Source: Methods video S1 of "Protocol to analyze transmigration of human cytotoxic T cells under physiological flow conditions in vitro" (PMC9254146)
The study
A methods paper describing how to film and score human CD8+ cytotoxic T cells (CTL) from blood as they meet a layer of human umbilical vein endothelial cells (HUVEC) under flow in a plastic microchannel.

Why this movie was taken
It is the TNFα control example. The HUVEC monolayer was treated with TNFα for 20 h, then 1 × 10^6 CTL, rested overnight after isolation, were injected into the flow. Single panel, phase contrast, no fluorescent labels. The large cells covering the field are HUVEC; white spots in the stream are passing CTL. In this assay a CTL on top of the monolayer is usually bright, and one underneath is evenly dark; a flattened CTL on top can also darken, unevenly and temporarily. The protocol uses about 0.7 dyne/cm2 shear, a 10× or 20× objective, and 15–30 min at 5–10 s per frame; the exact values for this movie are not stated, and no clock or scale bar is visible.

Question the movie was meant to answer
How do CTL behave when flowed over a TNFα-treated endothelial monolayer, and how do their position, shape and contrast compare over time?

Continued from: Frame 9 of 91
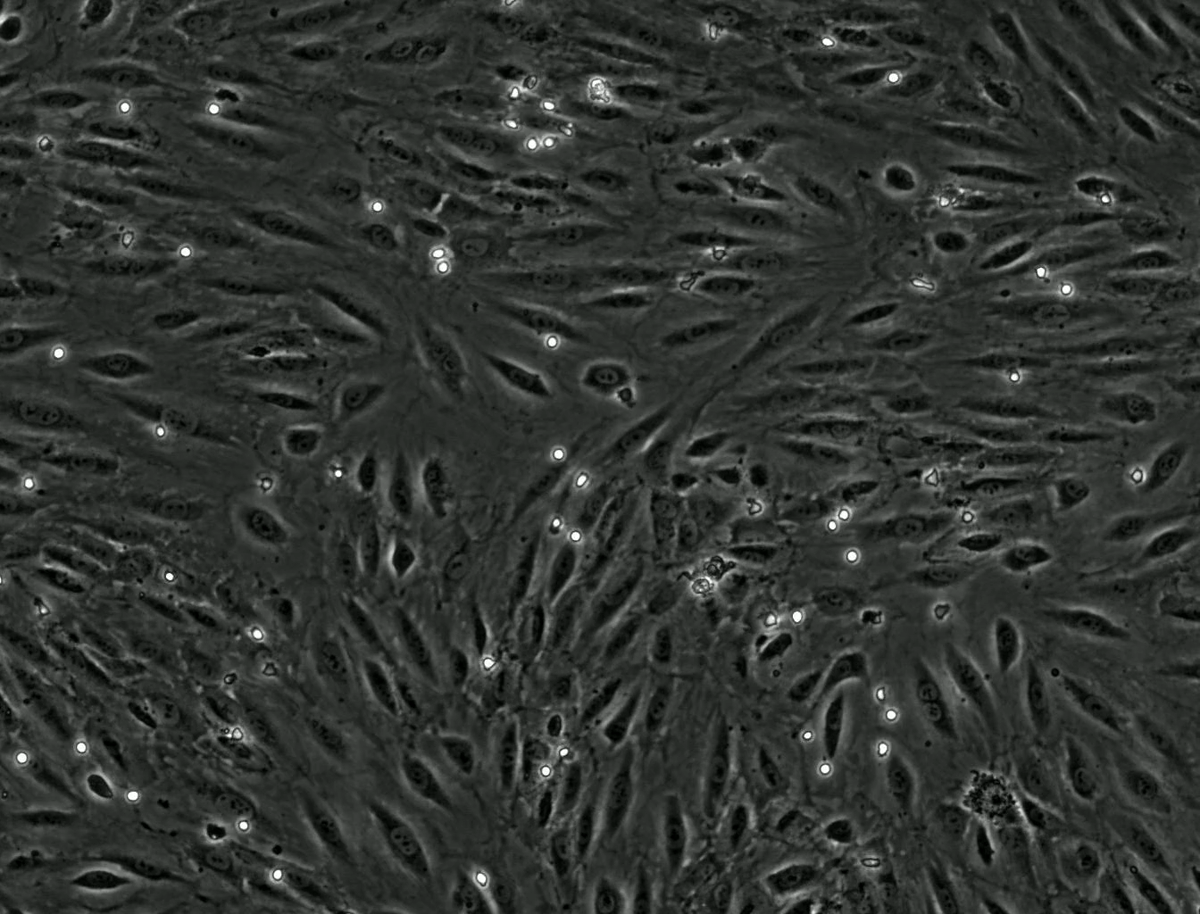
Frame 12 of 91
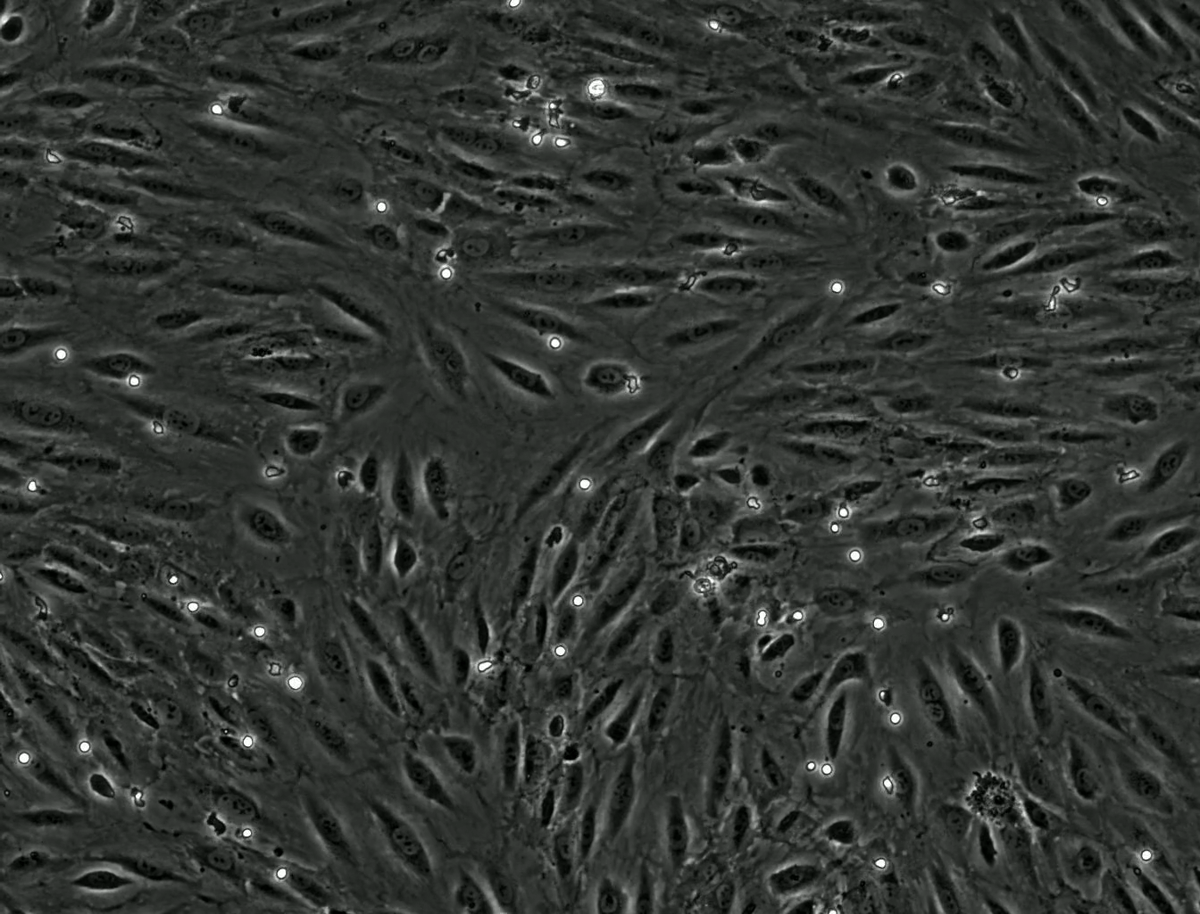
Crossing now looks more likely at a few sites, while many other CTL are still only spreading on top. Along the fan of HUVEC, two bright CTL darkened in place at separate sites. The upper one became an elongated dark body; the lower went through a half-dark stage and is now compact and almost evenly dark. Their low contrast has persisted over successive frames, which fits bodies slipping under the endothelium, probably after LFA-1–ICAM-1-guided crawling. Complete flattening on top is still possible.

Two of my three earlier candidates were probably wrong: the CTL at the rounded HUVEC became a pale, irregular outline, and the dark one above the fan's HUVEC gave way to a bright sphere by rounding up or replacement. The lower-left candidate stays dark but irregular.

Elsewhere several spheres became lobed and thin, including a pair on the right, probably through actin remodelling. Neighbouring CTL stay round, so activation remains unsynchronised. The HUVEC sheet shows no obvious gaps.

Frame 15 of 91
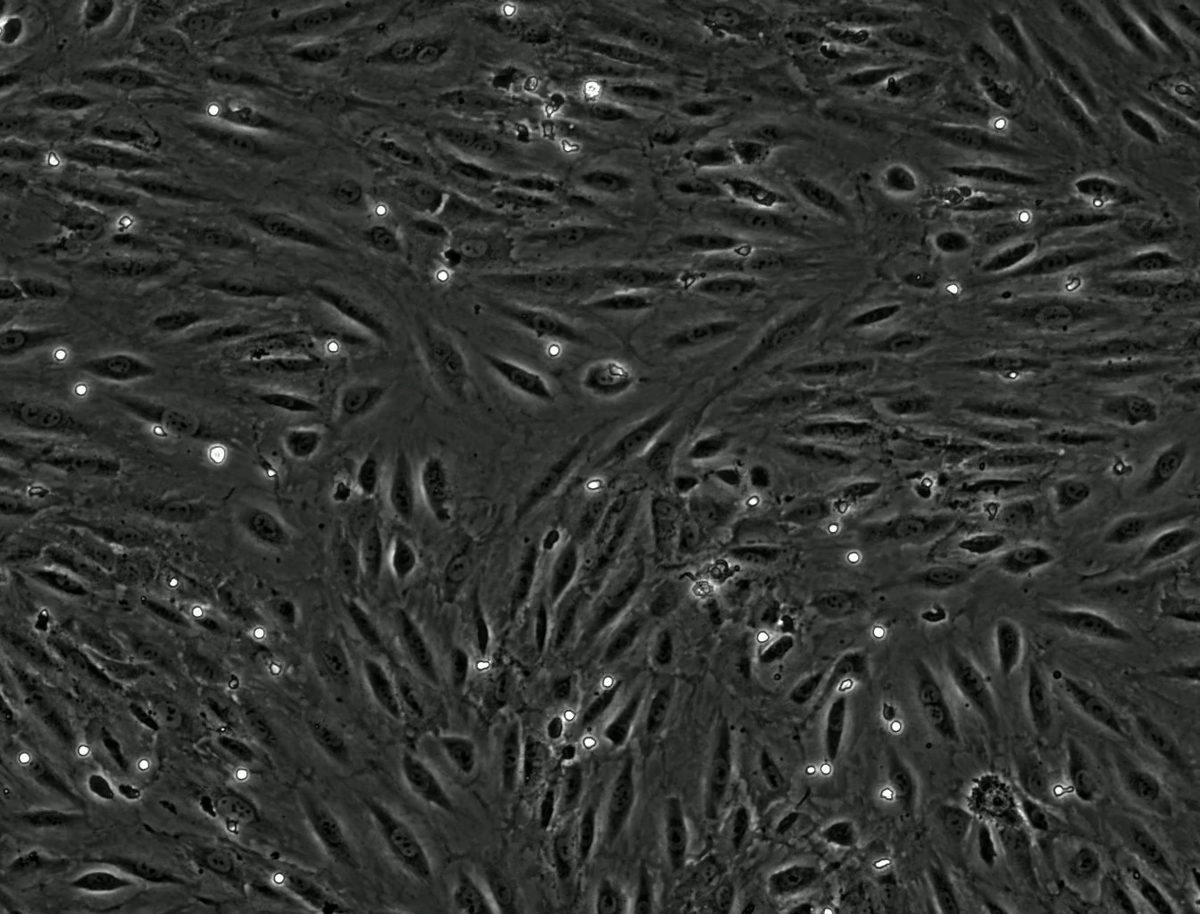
Arrested CTL are now cycling between flattening and contracting while still held, as expected of lymphocytes probing the endothelium. The CTL at the edge of the isolated HUVEC rounded up to a bright spot, then flattened again into a pale outline over that cell's nuclear region. Its sharp outline and displacement of about one diameter suggest crawling on top, probably using LFA-1 on ICAM-1. Another pale CTL brightened in place, then developed a thin tail.

Crossing remains probable rather than proven. Both dark bodies along the fan of HUVEC stayed dark and near their sites throughout, which strengthens that reading, although the lower one keeps a bright rim. New candidates are a half-bright CTL beside a small group of dark HUVEC, now nearly all dark, and a lobed CTL to the right that became a dark crescent. My lower-left candidate stays dark and has moved one to two diameters against the direction in which loose CTL slide, so it is crawling actively, beneath the sheet or flattened on it. Its round neighbour meanwhile flattened into a pale outline.

Round CTL still leave and arrive among the fan's HUVEC, so firm arrest is not universal.

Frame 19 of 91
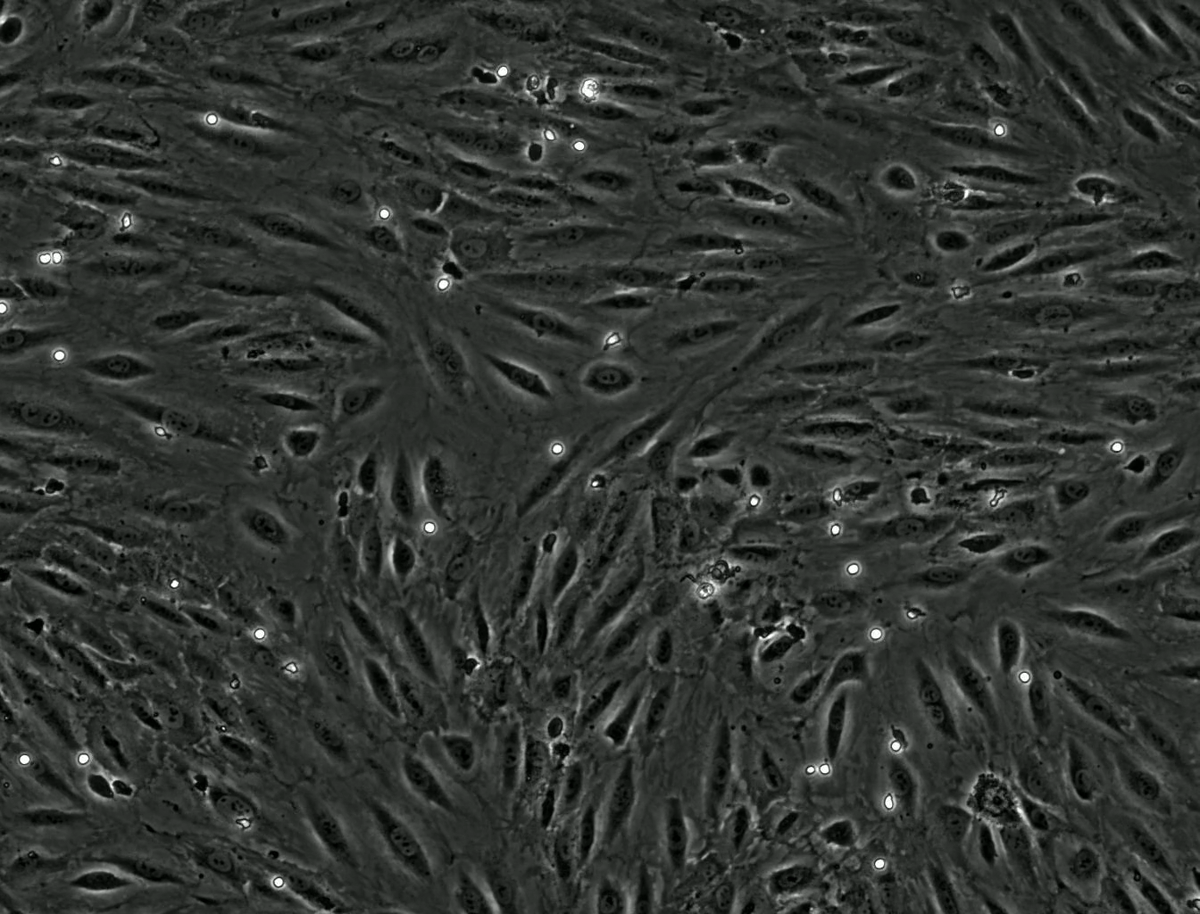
More held CTL are flattening and darkening, while the best-followed cell shows active crawling on top of the endothelium. The CTL over the isolated HUVEC's nucleus extended past that cell's edge, moved off it and became brighter, with a pointed process. A nearby round CTL slid the opposite way, faster with each step, presumably downstream. The crawler therefore seems to have moved against the flow, so drag did not carry it. In other work, LFA-1 on ICAM-1 supports such upstream crawling.

Two bright CTL, one near a rounded HUVEC on the left and one within the fan, darkened progressively in place through half-bright stages. That sequence fits gradual entry beneath the sheet, but both remain irregular, so flattening on top is possible. The two older dark bodies along the fan persist almost unmoved, which still favours crossing without proving it.

My dark-crescent candidate now looks doubtful: a partly bright, pointed CTL lies about one diameter from its site. Three round CTL in the fan have left, showing that weak holds continue.

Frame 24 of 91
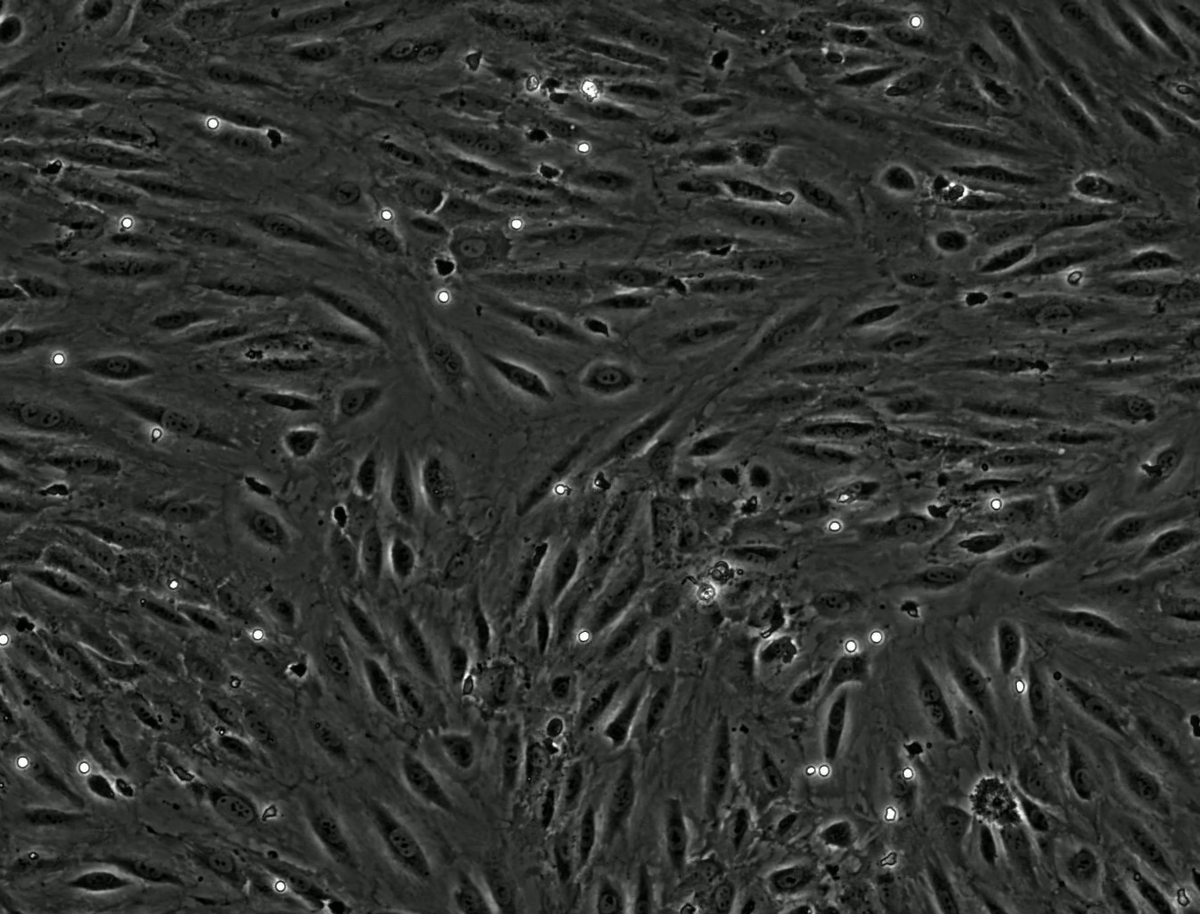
Several CTL are probably passing from the top of the endothelium to beneath it, although one dark, moving cell has just turned pale. The candidate near the rounded HUVEC on the left lost its last bright edge, then elongated and shifted steadily by one to two diameters. That drift ran downstream, but far slower than loosely held round CTL sweeping past. Dark contrast that survives shape change and movement fits actin-driven migration under the sheet.

My older lower-left candidate urges caution. It kept crawling against the flow while dark, but by the end of the interval it is a pale outline with a bright border, so it either lay flattened on top or re-emerged.

Higher on that side, a bright CTL darkened in place through a half-bright stage and has since stayed dark, as expected if it is squeezing through. The upstream crawler above the isolated HUVEC also became a dark oval after moving about one more diameter. It darkened only recently, so temporary flattening is possible.

The candidate within the fan remains unresolved, with a bright-edged outline near its site. Elsewhere, a touching pair stays round throughout, so lasting adhesion does not guarantee spreading.

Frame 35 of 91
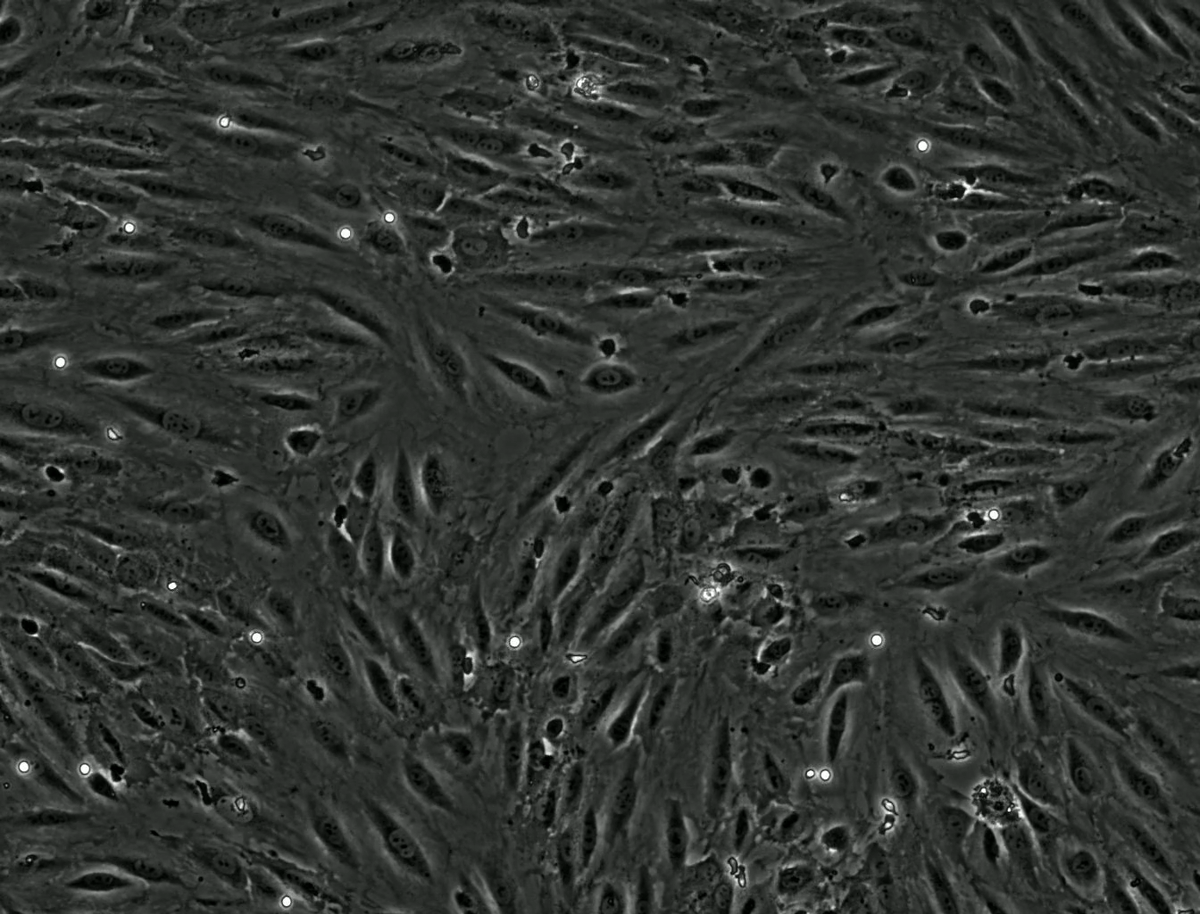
Several CTL now appear to be going from landing to crossing in sequence. The clearest sits at the right of the fan: the sphere became half-bright in place, turned dark within a few frames, then drifted about one to two diameters while staying dark. Keeping low contrast while it moves fits migration beneath the HUVEC. A CTL at the fan's upper edge took a slower route, first a flat, outlined cell and only then a dark body, so spreading on top can precede probable entry. It is too recently dark to be certain.

The crawler above the isolated HUVEC has stayed dark, changing shape and moving against that cell's edge, which fits crossing but also a CTL lying flat on top.

Adhesion remains uneven. A round CTL slid downstream, accelerating as its bonds presumably failed; a lower CTL slid briefly, then stopped and flattened into an outlined wedge. A touching pair stays round. In the HUVEC sheet beside the fan, a smooth, pale, sharply bounded patch has spread to about three CTL diameters and persists. It could be a small gap or a very thin endothelial margin, and no CTL is seen entering it.

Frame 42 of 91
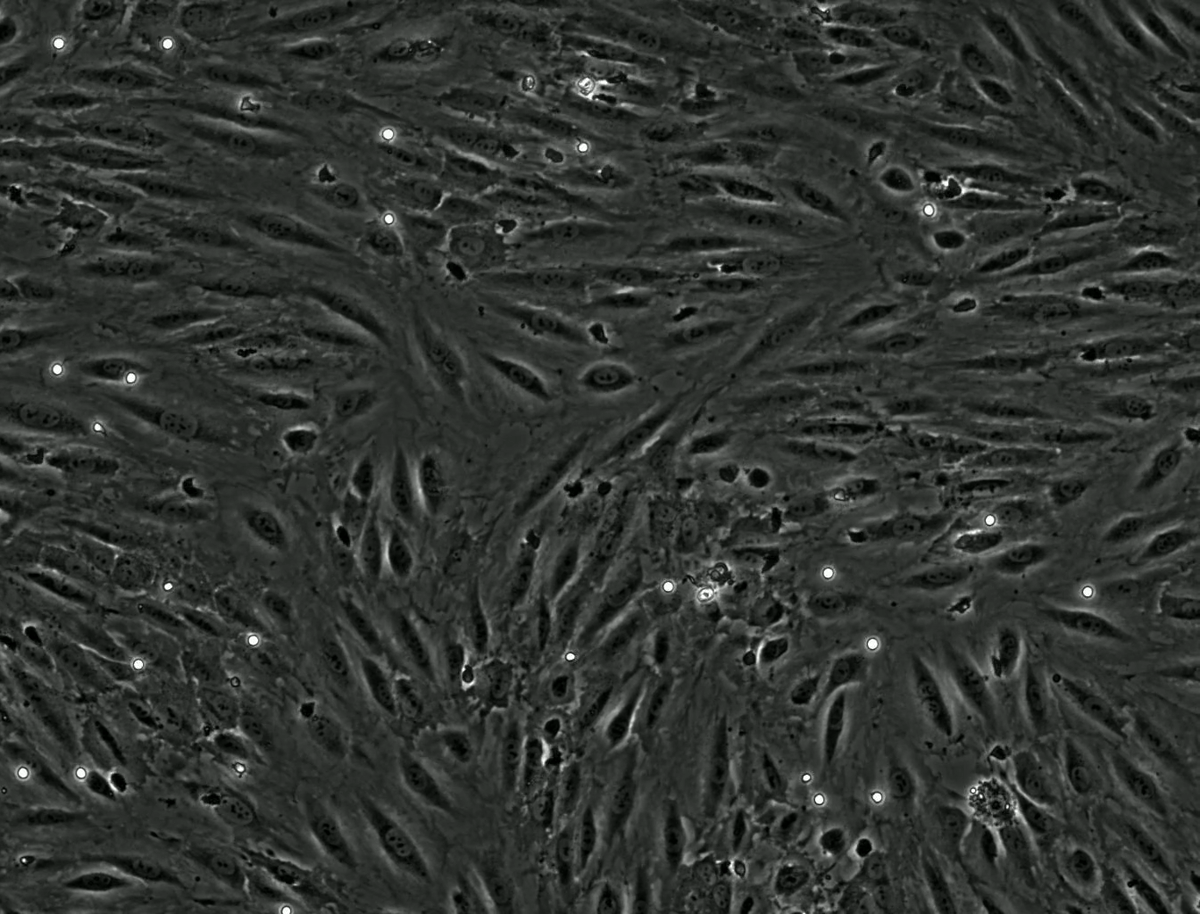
Darkening under the endothelium and flattening on top of it are running side by side, and some darkening reverses even after lasting several frames. A CTL in the open gap right of the fan went from an outlined shape to nearly uniform dark, then regained patchy contrast and bright edges, most simply explained by thinning and partial contraction on top. A dark CTL beside a lasting round one spread into a pale outline over a neighbouring HUVEC. A few frames of darkness are therefore weaker evidence of crossing than I implied earlier.

Better candidates remain. A bright-edged CTL against a spindle HUVEC darkened and has stayed dark, perhaps slipping beneath its margin. Another, near the granular cell, contracted to a bright body before darkening, but only very recently. The crawler above the isolated HUVEC stays dark while elongating and shifting, though it shows some bright rim.

Near the lower edge, an outlined CTL appears to have rounded up into a sphere, so spreading is reversible. Meanwhile a round CTL slid slowly, then quickly downstream, presumably as its bonds failed.

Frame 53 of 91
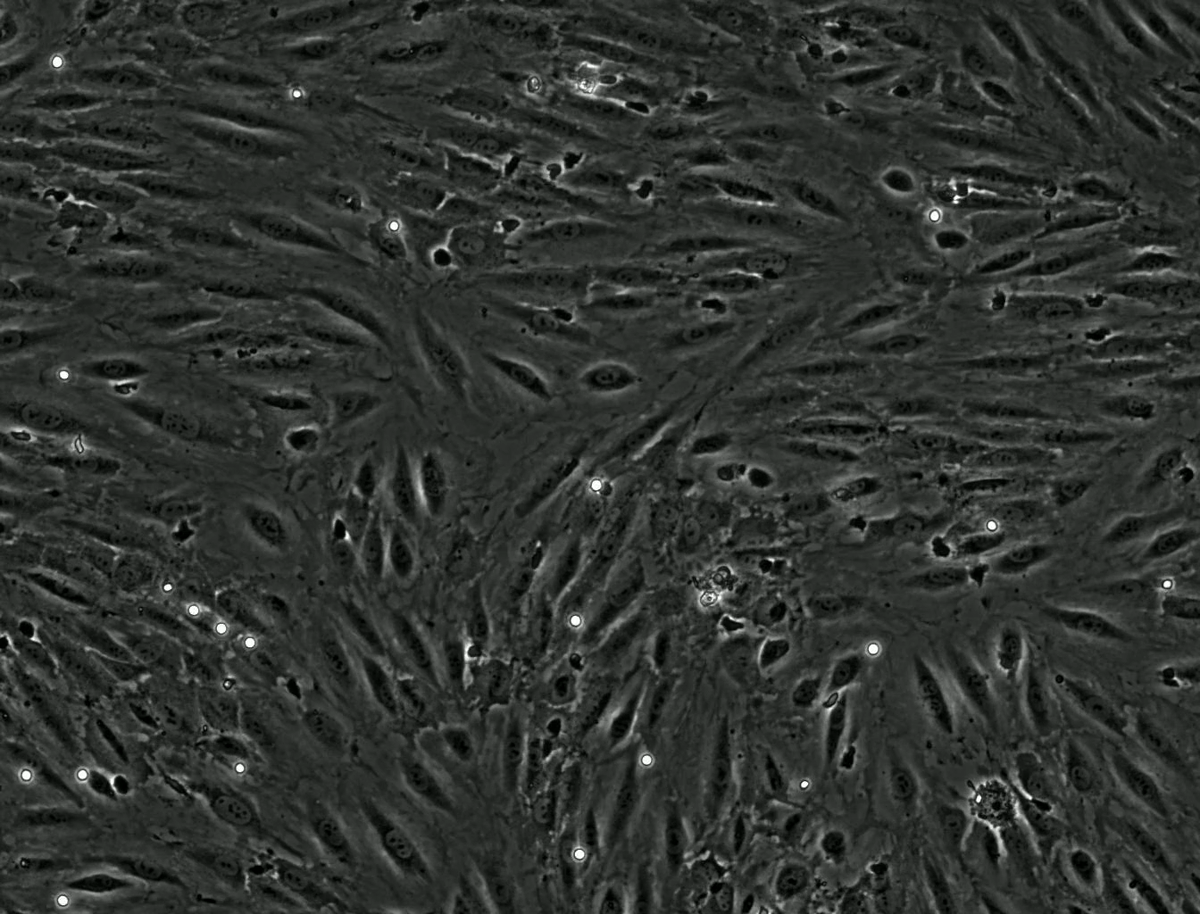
Dark CTL are now travelling well beyond their entry sites, which strengthens the case that some are beneath the endothelium. The crawler above the isolated HUVEC moved about three diameters, mostly across the flow, reaching a neighbouring HUVEC's nuclear region. Another, near the rounded HUVEC on the left, shifted two to three diameters downstream. Both changed shape but stayed dark, as expected of actin-driven migration under the sheet, although traces of bright edge leave some doubt.

On top, a pale, outlined CTL in the upper left crawled steadily about three diameters across the flow, then rounded into a bright sphere within two frames. Drag would not carry it sideways, so it was probably crawling on integrins, then contracted without crossing. Nearby, a dark CTL turned into a pale outline over a HUVEC nucleus, another reversible darkening.

One round CTL held its place throughout while a newly touching partner slid away within a few frames, so firm arrest can last without spreading.

